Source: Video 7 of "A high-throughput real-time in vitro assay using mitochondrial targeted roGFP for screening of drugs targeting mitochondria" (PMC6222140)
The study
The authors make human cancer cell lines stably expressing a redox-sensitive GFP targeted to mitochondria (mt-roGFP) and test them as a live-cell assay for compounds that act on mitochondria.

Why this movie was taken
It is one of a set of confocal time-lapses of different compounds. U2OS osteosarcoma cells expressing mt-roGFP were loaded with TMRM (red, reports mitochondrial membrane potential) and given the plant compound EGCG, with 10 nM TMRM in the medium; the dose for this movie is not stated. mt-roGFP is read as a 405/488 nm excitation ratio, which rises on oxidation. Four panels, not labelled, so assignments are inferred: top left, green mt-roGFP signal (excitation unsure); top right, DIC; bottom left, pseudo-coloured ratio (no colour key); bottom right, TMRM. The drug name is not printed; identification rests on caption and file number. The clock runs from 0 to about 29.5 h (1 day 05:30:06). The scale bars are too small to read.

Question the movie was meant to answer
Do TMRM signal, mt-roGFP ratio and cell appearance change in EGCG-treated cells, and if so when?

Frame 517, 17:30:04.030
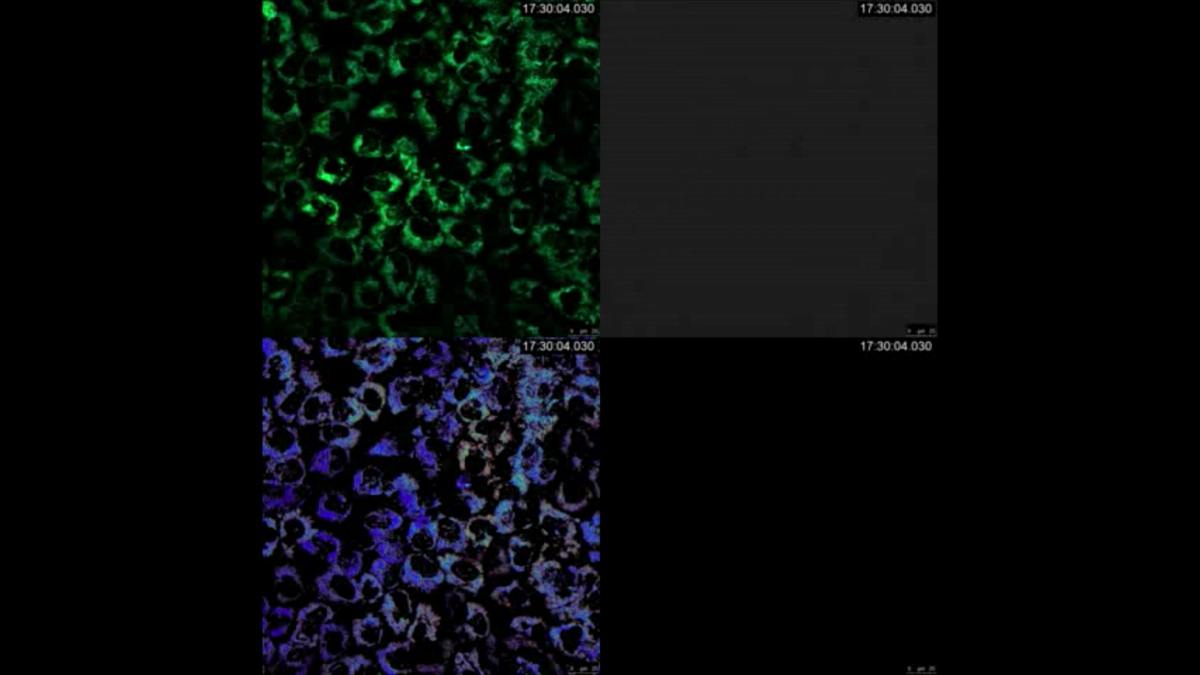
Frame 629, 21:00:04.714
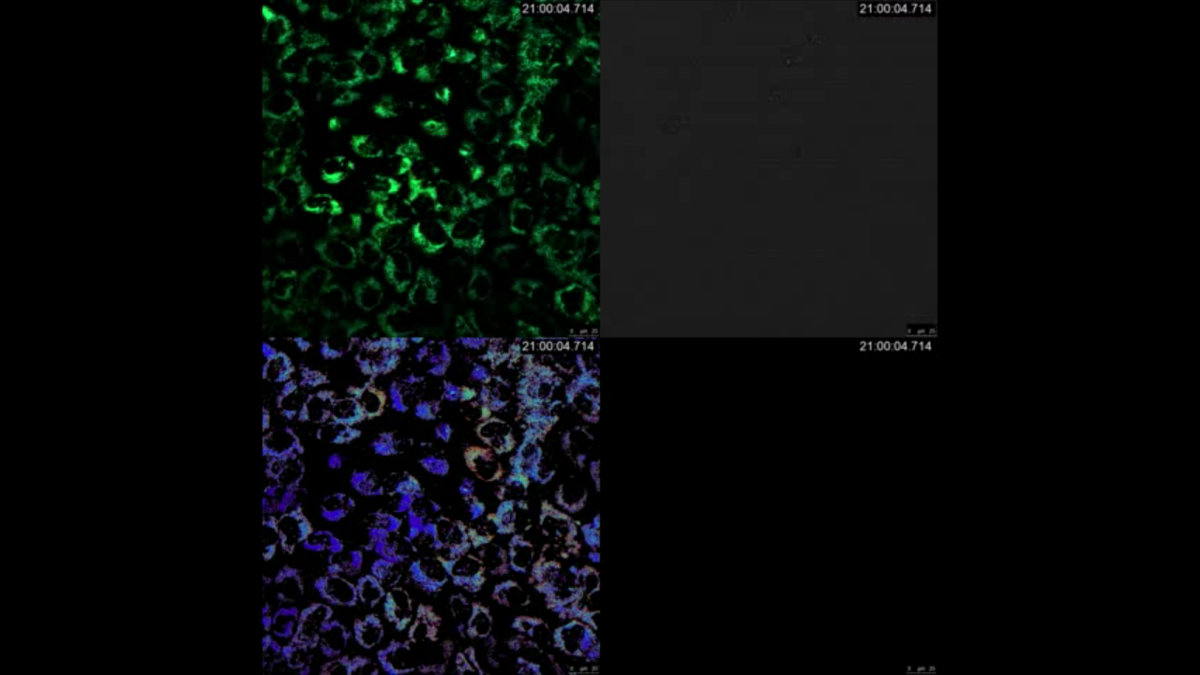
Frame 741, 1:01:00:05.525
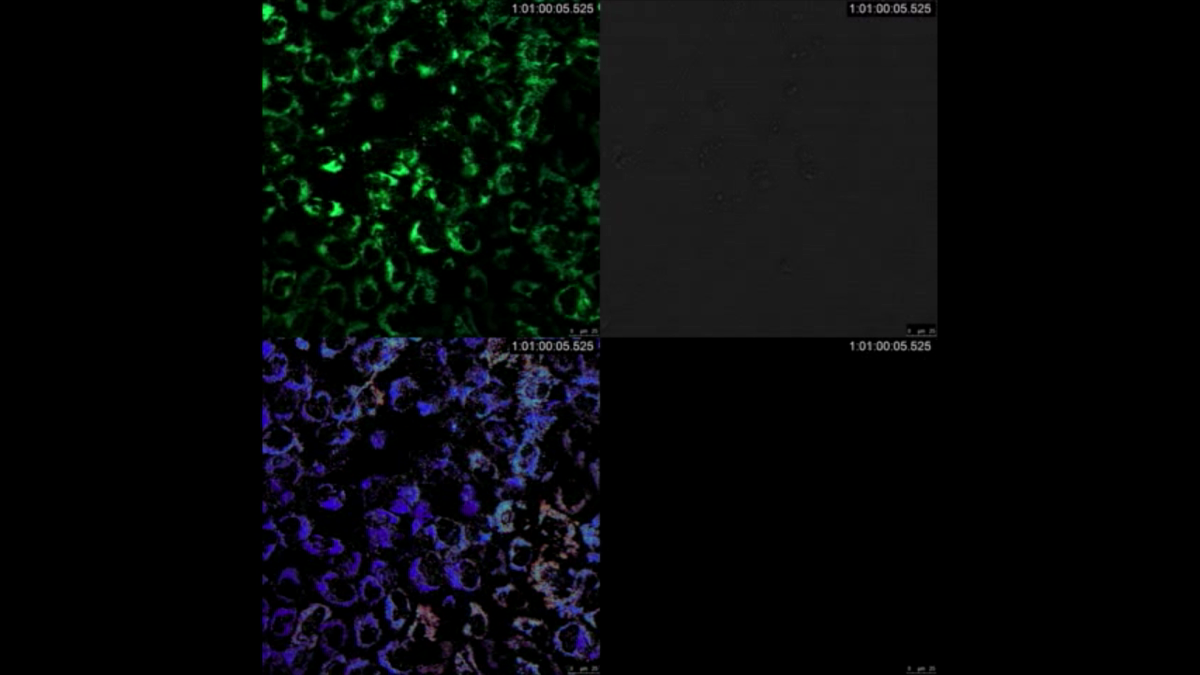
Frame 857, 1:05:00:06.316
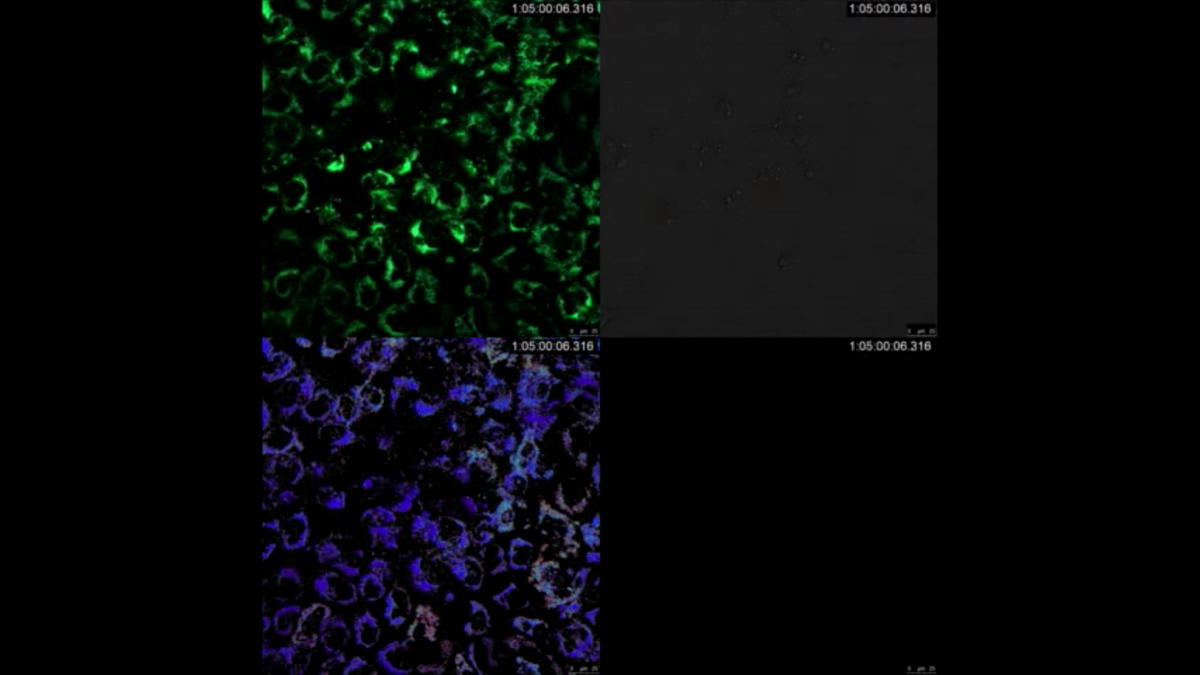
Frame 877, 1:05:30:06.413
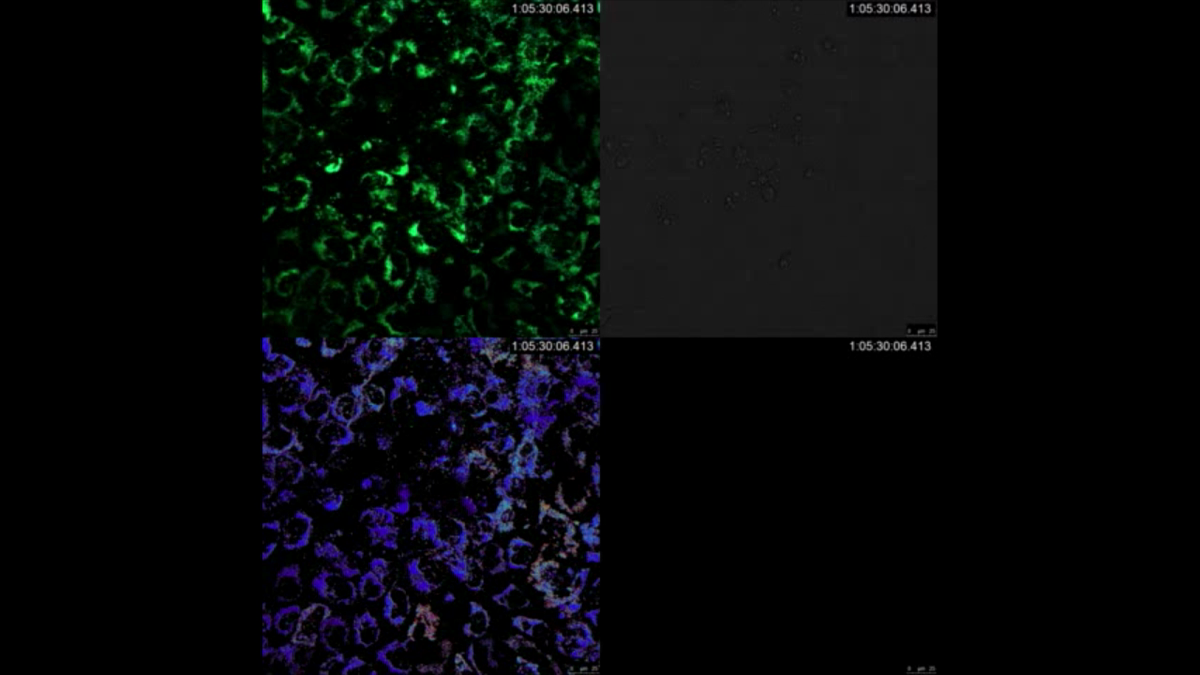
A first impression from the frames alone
Late shift toward matrix reduction spreads through living cells behind the first cluster of deaths. From about 21.5-23 h, cells that still hold open mitochondrial rings move to the reduced end of the mt-roGFP ratio. Neighbouring regions follow over the next hours. Survivors take on a ratio like that of the compacted bodies without contracting. This is opposite to the oxidation the notes record for dying cells with camptothecin and staurosporine. Seen: the order and direction of the ratio change. Inference: induced glutathione synthesis, slowed respiration, a signal from dying neighbours, or uptake of coloured EGCG products absorbing 405 nm excitation. The regional order argues against a single field-wide optical drift but does not exclude local absorbance.

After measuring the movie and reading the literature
Late fall in mitochondrial redox ratio under EGCG
In one EGCG movie, 36 of 54 cells that stayed spread shifted their mitochondrial redox reporter towards its reduced colour at about 20 to 28 hours, while the reporter did not fall in three movies of other drugs; the cause is untested.

Nothing in this movie calibrates the probe or tests whether the cells live, and there is no second EGCG or untreated movie. The claim is therefore limited to one field.

EGCG is used in the paper as a compound that oxidises mitochondria. Here the mitochondria of spread cells hold a fairly high mt-roGFP ratio for about 20 h and then move to the reduced end of the colour scale. The camptothecin and staurosporine movies fix the scale's direction, since their dying cells go from blue to orange.

The fall is real in the pixels. Of 54 tracked cells that kept area and pattern, 36 fell and 18 did not, each fall taking about 1.5 h. The overlay panel agrees, with blue per green down 12%. By tiles, 27 of 36 fall with EGCG and none in the resveratrol, camptothecin or staurosporine movies.

The spread from the deaths is weaker than the first reader wrote. Among shifted cells, those near bodies rounded in DIC shift earlier (22.0 h within 40 px, 24.5 h beyond 70 px; rho 0.46). But the share that shifts is not higher near deaths (5 of 9 against 22 of 31), the size of the fall ignores distance, and distance to the centre of the lost cells gives only p=0.07. Thirteen of the 36 fall together at 22-23 h, when image sharpness also rises. Shared density or local sensitivity could set the order.

The meaning is uncertain. Transmitted light drops by about 60% in this well, probably from coloured EGCG products, but this is over before the shift. Green rises 15%, which 405 nm absorption alone should not cause; yet total blue stays flat, so the expected fall in 405 signal is not shown. True probe reduction is still the best fit, at about even odds. It may be a return towards normal, because this well starts higher than the other movies and ends near where camptothecin starts, though settings may differ. In worms EGCG gives an early rise of reactive oxygen and a drop below control at 24 h, the same shape.

'Living' and 'survivors' are not shown. Cells later compacted or lost were already low hours earlier, so the shift could be an early step of death. Seventeen shifted cells still passed the shape test about 6 h later, which argues against a fast one.

The text read and Figs. 2 and 3 report oxidation with EGCG, not this fall. The picture of Supplementary Fig. 7 could not be opened. Raw 405 and 488 traces, calibration and a viability dye would decide it.

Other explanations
1. Early stage of a dying process, not survival (about 25%). For: cells that later compact or are lost were already low (0.36 against 0.56 at 15.5 h); crowded tiles decline slowly for hours. Against: 17 shifted by 23 h and still passed the area and pattern test at the end, about 6 h later; that test is lenient and is not viability. Inference: EGCG or its quinones could reduce or alkylate the probe in leaky cells.
2. Coloured EGCG products absorbing 405 nm (about 15%). For: transmitted light falls from 72 to 28 grey levels (resveratrol 83 to 79); flat blue with rising green. Against: darkening is over by 20 h and flat during the shift; cells fall at different times; absorption alone should not raise green. Local uptake is not excluded.
3. Instrument, focus or codec change (about 10%). For: 13 of 36 shifted cells fall at 22-23 h, when sharpness rises. Against: resveratrol shows no fall (whether it was the same run is inferred from equal interval and length), some tiles do not fall, others fall at 26-28 h, and the overlay panel agrees.
4. Signal from dying cells (about 8%, overlaps with the best explanation and rival 1). For: distance-timing correlation in the 36 shifted cells. Against: share shifting is not higher near deaths (5 of 9 against 22 of 31) and size is unrelated to distance; crowding or local sensitivity could set the order.

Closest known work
Nearest opened: PMC8544342 (passages). EGCG blocks complex I in worms: reactive oxygen rises at 6 h, then drops below control at 24 h, with induced SOD. Same two-phase shape and hours; differs in organism, dose (2.5 uM), probe, no single cells or deaths. Left as new: the late fall of a matrix thiol probe, cell by cell, in EGCG-treated cancer cells, and a weak link of its timing to nearby deaths.
PMC6222140 (source, opened in parts): same cells, probe and drug; reports oxidation.
PMC4397056 (opened, passages): rat hepatocytes, 24 h EGCG: injury and potential loss; ROS falls at low dose and rises at the highest. No matrix redox time course.
PMC11639682 (abstract only, not opened): ferroptotic waves of reactive oxygen spreading death at about 5.5 um/min; opposite redox sign.
PMC9495782 (abstract only): EGCG oxidation products and uptake, relevant to rival 2.

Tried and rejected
Intensity dependence (fall persists at matched green intensity except in the brightest, already low fifth). Lateral drift (about 1 px). Shared laser drift (resveratrol rises; same run is inferred). Medium darkening as direct cause (wrong timing). Order as only a left-right or starting-ratio effect (partial correlation 0.45 remains). A single field-wide step (a cluster at 22-23 h, but a tail to 27.5 h). The first set of 'lost' cells may include tracking failures, so the test was repeated with hand-picked DIC bodies. The 405-only estimate (blue minus 0.25 x green, -28%) rests on an assumed bleed-through and is not relied on. TMRM darkness is not used as evidence of potential loss: that panel is dark in the resveratrol movie too.

